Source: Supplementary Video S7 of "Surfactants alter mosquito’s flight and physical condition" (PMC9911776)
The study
The authors apply aqueous surfactant solutions and other liquids of differing surface tension to Aedes albopictus mosquitoes, by spray or as small measured volumes, and examine how the liquids interact with the body surface and whether behaviour changes.

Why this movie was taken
It shows one mosquito given 3 mM DOSS (sodium dioctyl sulfosuccinate, an anionic surfactant; surface tension about 28 mN/m) on the thorax; a companion movie uses 20 mM. In the methods, mosquitoes are anaesthetised on ice and 130 nL is put on the centre of the thorax with a microliter syringe. Single view, ordinary light, no fluorescent marker; no dye is mentioned for this movie. The animal is seen on a metal support that the methods do not describe. Filmed at 30 fps according to the methods; the file has 909 frames, about 375 distinct, so playback timing is uncertain. No clock or scale bar is visible in the first and last frames.

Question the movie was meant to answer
What does the applied liquid do on the mosquito's surface over time, and does the appearance of the body change?

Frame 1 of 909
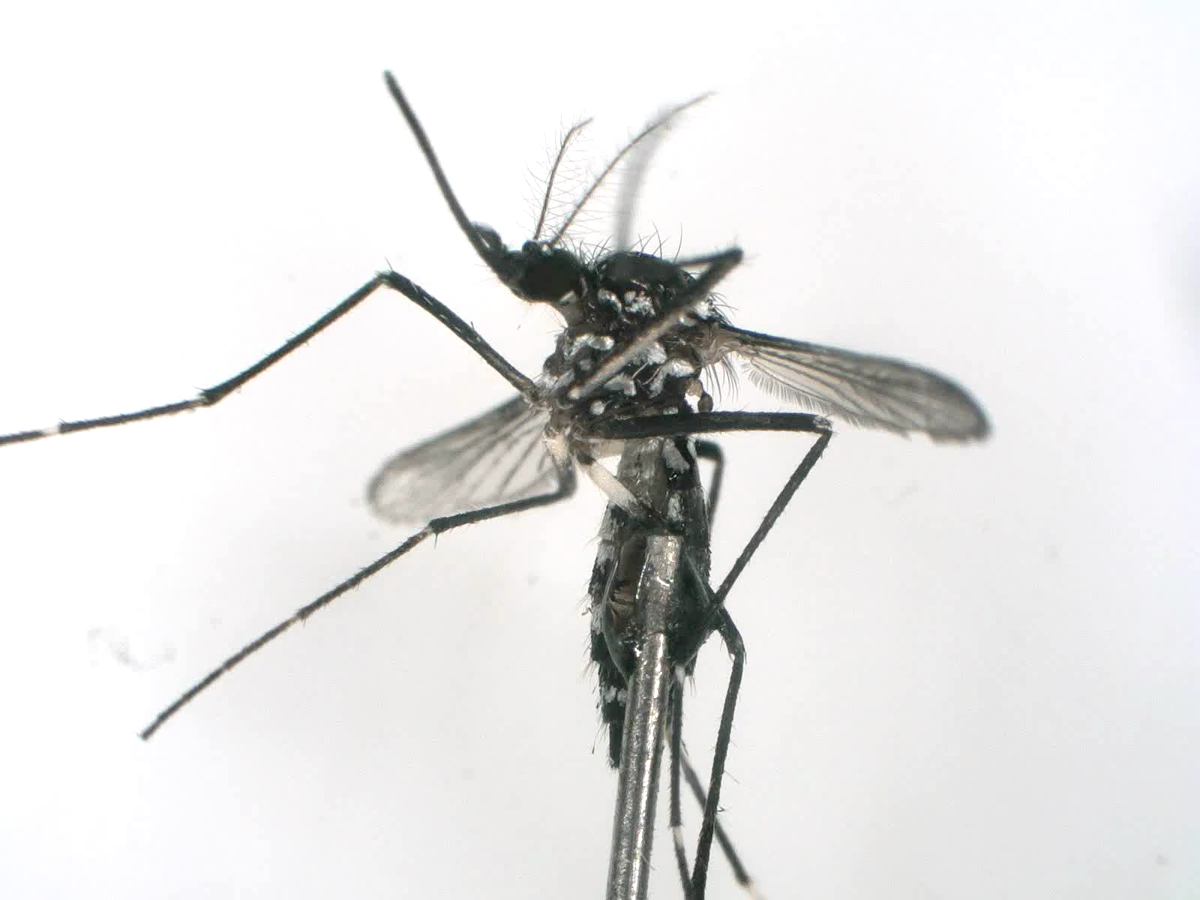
The animal is an adult *Aedes albopictus*, probably female given its sparsely haired antennae, held by the abdomen on a metal support. Its waxy cuticle is clothed in overlapping scales and bristles that trap air, so in mosquitoes generally plain water beads up and rolls off. The same surface protects the breathing system: air enters through paired spiracles, two pairs on the sides of the thorax and more along the abdomen, and travels through tracheae directly to the tissues, including the flight muscles that fill the thorax. DOSS lowers the liquid's surface tension to about 28 mN/m, which should let it wet this coat and creep between the scales instead of beading. The experiment asks how far it spreads, and whether it could reach the spiracles.

The thorax looks dry now. The white scale patches on its side are bright and sharply bounded, as expected when air in and around scales scatters light, and the bristles stand separately. The wings are spread and a haltere is exposed behind the wing base. No drop is evident on the thorax; the glossy area around the support is probably adhesive. The spiracles are not resolved, and one frame cannot show whether the mosquito is still anaesthetised.

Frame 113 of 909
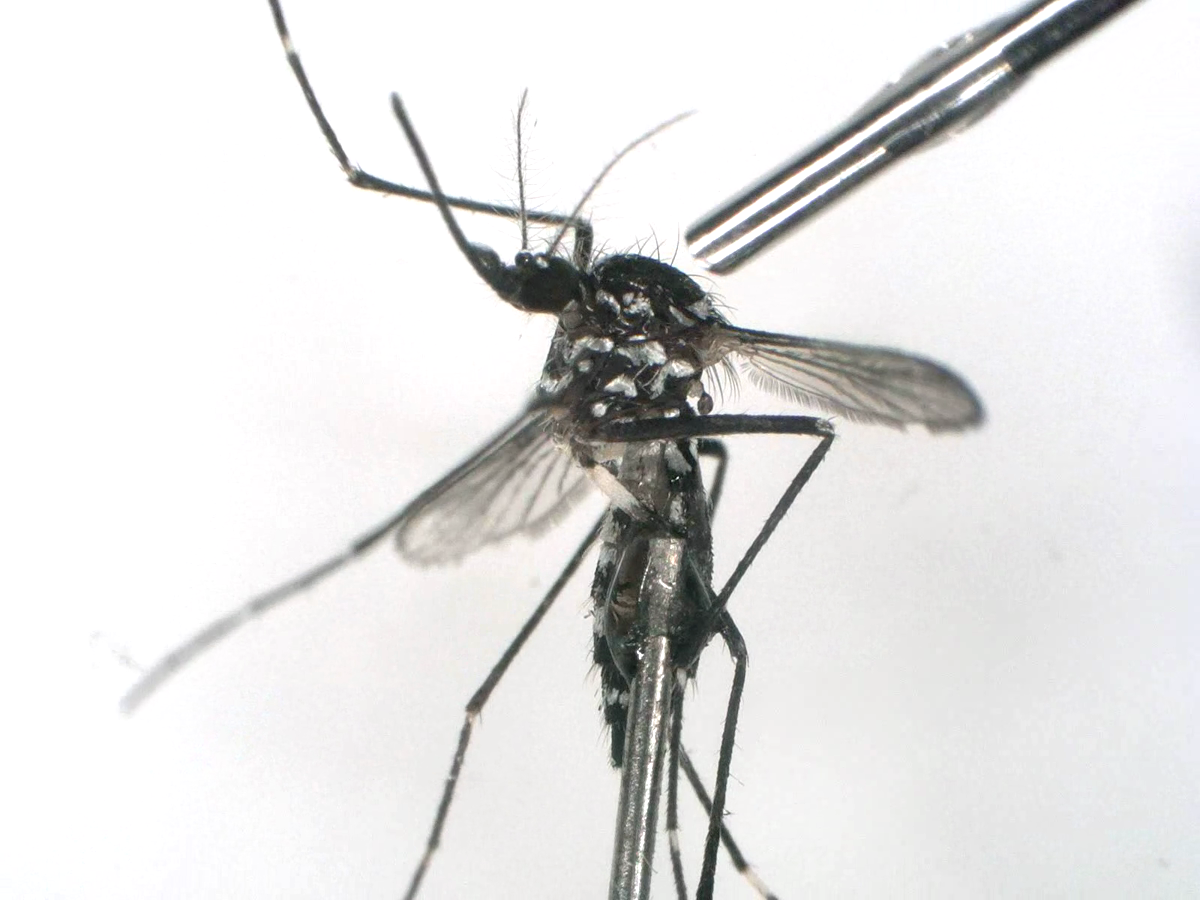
The mosquito is awake, which settles the anaesthesia question: its nervous system drives vigorous leg movements and short bursts of wingbeats before any liquid arrives. The first bout, with legs blurring and both wings briefly smeared, precedes the syringe needle coming into view. When the needle later comes close to the back, both wings blur into translucent fans for a few frames and then stop, still spread. A wing that smears on both sides of the body within single exposures is probably beating, so the flight system works at baseline. In many insects loss of foot contact triggers flight, so these may be short flight or escape attempts that residual chilling or the tether cuts off. Later leg movement alone cannot be credited to DOSS.

One near-side leg repeatedly rests with its femur raised across the side of the thorax toward the wing root. Muscle must hold it there, because the body is dry. Another leg stays bent with its far end near the mount, probably caught in adhesive.

The needle now hovers just above the back of the thorax, with no drop evident on the cuticle. The side scale patches remain bright and the bristles separate, so the coat still appears dry and air-filled: the baseline for judging wetting.

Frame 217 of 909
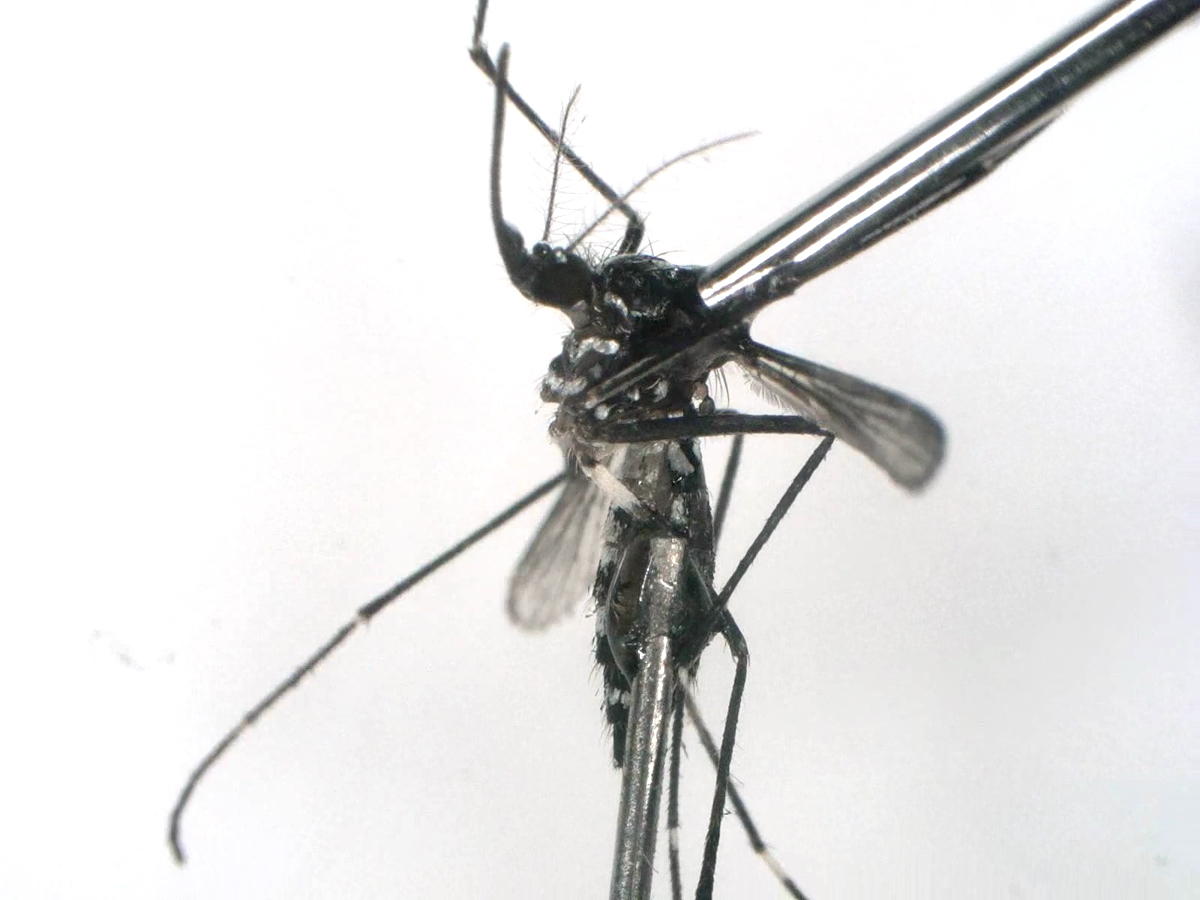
The DOSS solution has now reached the thorax and is wetting its coat rather than beading. The mosquito answers the needle's arrival first: as the tip presses on the back, legs kick, one swings up against the needle, and both wings blur into fans over several frames. This is probably a mechanical escape response, because no liquid shows yet. Liquid then glints between the needle tip, the cuticle and the raised leg. The scales and bristles of the back darken into a glossy mass, and one more short wing flutter follows while this is under way. After it the wing shifts or flicks without another sustained fan.

Near the end the darkening drops quickly below the wing base: bright patches on the rear half of the side vanish almost together, while those at the front, near the neck and leg bases, stay white. Liquid is probably replacing air in and around the scales, so they scatter less light; pigment need not change. Capillary suction between scales probably drives this spread. It brings liquid toward the hind thoracic spiracle, which lies below the wing base in mosquitoes, but entry cannot be seen.

The nearer wing lowers and looks narrower, and the far wing draws in toward the abdomen, through hinge movement or capillary pull. The raised leg may be pushing at the needle or held by liquid, but it also rested in this pose when dry.

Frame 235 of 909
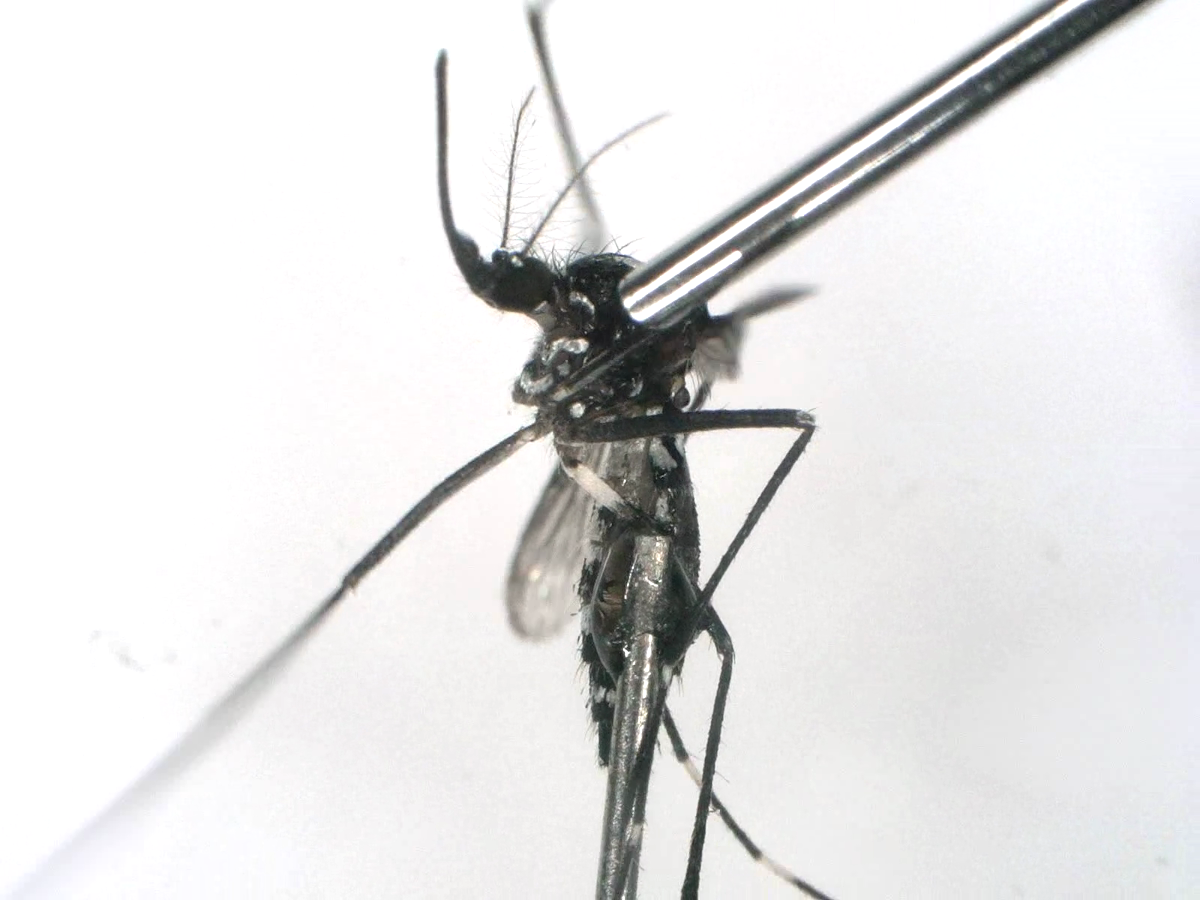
The liquid stays on the back of the thorax as a wetting film, and the mosquito remains strongly active beneath it. When the needle draws slightly back, the back looks smooth and glossy; when the needle returns, a concave bridge of liquid joins it to the cuticle, as expected of a liquid that clings to the coat. The rear of the thoracic side stays dark, while patches at its front, toward the neck and leg bases, stay bright, so air probably remains around those scales.

The nearer wing, lowered and nearly still through most of this interval, abruptly swings up and appears twisted or folded as the needle presses back, the thorax shifts and two legs blur. This shows the hinge is still mobile and the film has not pinned the wing. Flight or steering muscles may have moved it, but the needle could too: in flies, pressing down the roof of the thorax levers the wings up. A single stroke cannot separate these, nor show sustained flight.

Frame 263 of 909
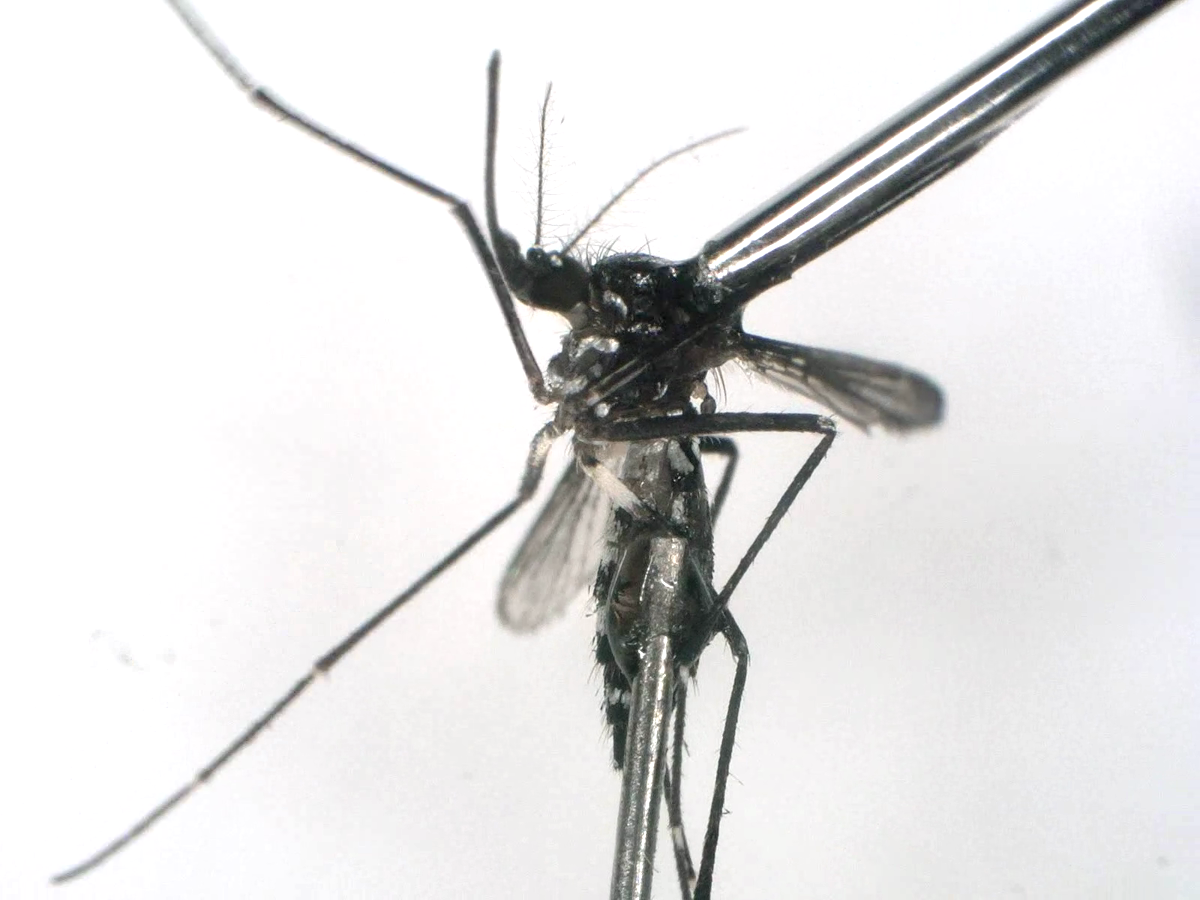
The DOSS solution now acts as a capillary bridge tying the back of the thorax, the wing root, the needle and the raised leg together. A smooth concave edge runs from the needle and leg to the wing root, and glossy liquid gathers between the leg and the side of the thorax, then thins as the needle draws rearward. Low surface tension weakens capillary pull, but good wetting lets the liquid fill narrow gaps and join surfaces that were separate.

The raised leg stays against the needle while other legs keep swinging, as a liquid hold would predict; it may also be pushing, and muscle alone held a similar pose before dosing. The nearer wing comes back down after its abrupt upswing, rises once more and lowers again. These isolated excursions lack the fan-like blur of the earlier wingbeat bursts; muscle, thoracic deformation or the bridge could cause them.

Patches at the front of the thoracic side remain bright, while the rear of the side, from wing base down toward the haltere, stays dark. Continued leg movement shows no knockdown so far.

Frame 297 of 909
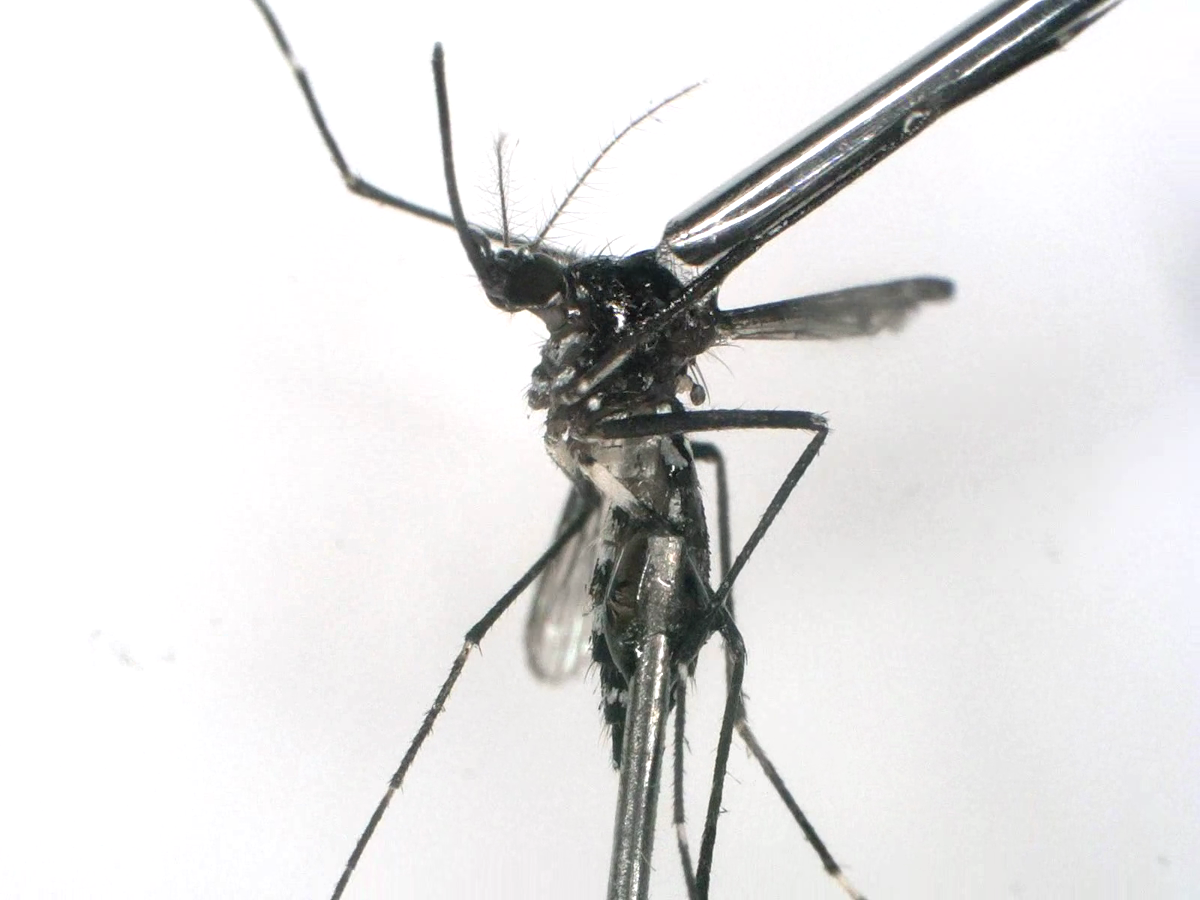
The DOSS solution keeps spreading along whatever touches the wet thorax, including the needle itself. As the needle lifts, the back carries a smooth film with a concave edge. After it returns, beads and glossy streaks appear in the groove between needle and raised leg, probably because the narrow gap draws liquid in by capillarity. Some of the dose may therefore sit off the body. Liquid also shines on the thorax side above the leg, then shifts as needle and leg move.

The nearer wing swings up and this time stays up, even when the needle lifts again, so a brief push on the thorax is a less complete explanation. Hinge muscles, a thorax still deformed or capillary bridging could hold it. Its ragged trailing edge suggests folding or clinging of the membrane.

Other legs still reposition, one fast enough to blur, so there is no knockdown. The lower side patches look slightly duller, but body tilt could explain that; the haltere still hangs free.

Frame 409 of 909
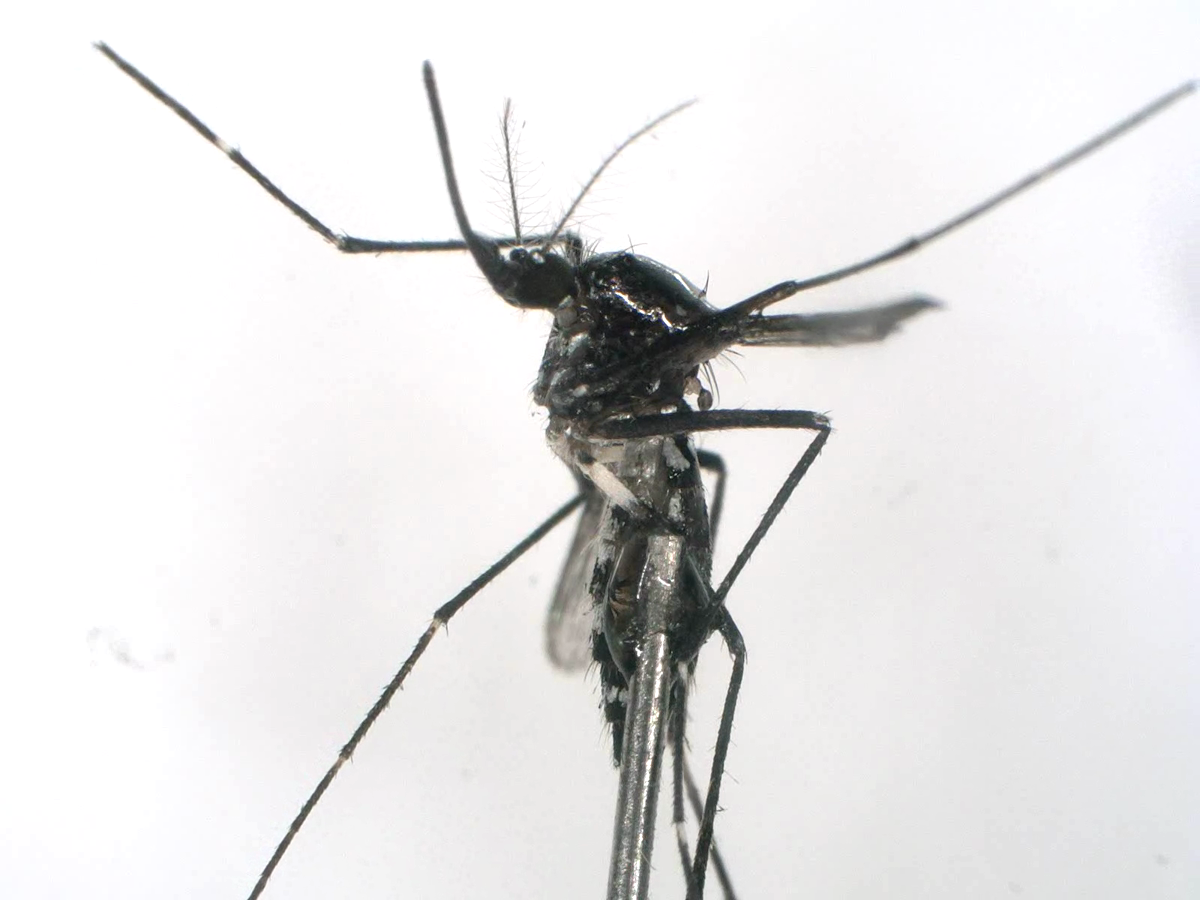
With the needle gone, the DOSS solution stays on the mosquito as a smooth cap over the back of the thorax, and the wetting has now taken in the front of the thoracic side as well. The white patches near the neck and front leg bases fade around the time of the final struggle and do not recover when the body settles, so liquid probably displaced air there too rather than tilt hiding them. The share of the side that looks bright falls by roughly half and then holds nearly steady. White scales on the hind leg base and abdomen persist, and the haltere hangs free.

The struggle comes just before the needle leaves: the thorax heaves, the nearer wing is thrown up along the needle and drops back, and two legs blur. As the needle withdraws, the outer part of the raised leg comes away and extends rearward, so any liquid link to the needle was easily broken. Its femur still lies along the thorax to the wing root, and the wing stays lifted with a ragged, apparently folded margin. Neither pose needs the needle; liquid may hold both, but the leg took this pose by muscle when dry.

Leg activity then falls to slow drift, and the long highlight along the cap starts to break up. Loss of needle contact, a pause between struggling bouts or early DOSS impairment could each explain the quiet; it is not yet knockdown.

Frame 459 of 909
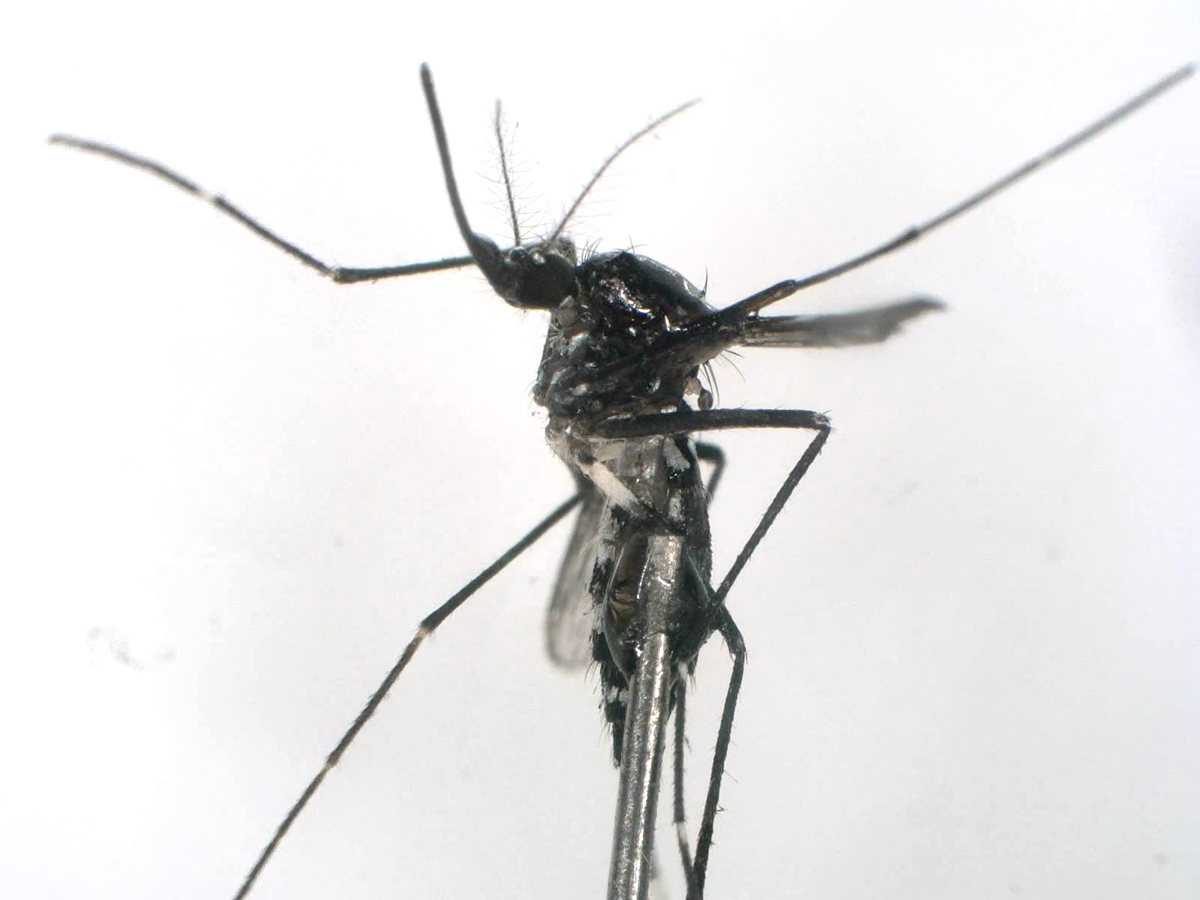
The mosquito stays in a low-activity state for most of this interval, then its legs begin to move again. One foreleg lowers gradually, slowing as it goes, and its outer segments change from straight to gently curved. In fruit flies slow motor neurons control low-force postural movements (PMC7347388), so this could be controlled repositioning; falling muscle tone and passive sagging would look similar.

At the end the same foreleg lifts slightly and blurs along its outer part, while the long leg on the other side of the mount shifts outward. Several legs moving together suggests a new bout is starting, which favours a pause over progressive paralysis, though mild DOSS impairment remains possible.

The solution still caps the thorax, but its long highlight breaks into shorter pieces, perhaps as the film begins to thin over the scales. The thoracic side stays dark, while leg-base and abdominal patches stay white. The raised leg and lifted wing also hold their positions, through liquid, sustained muscle tone or both.

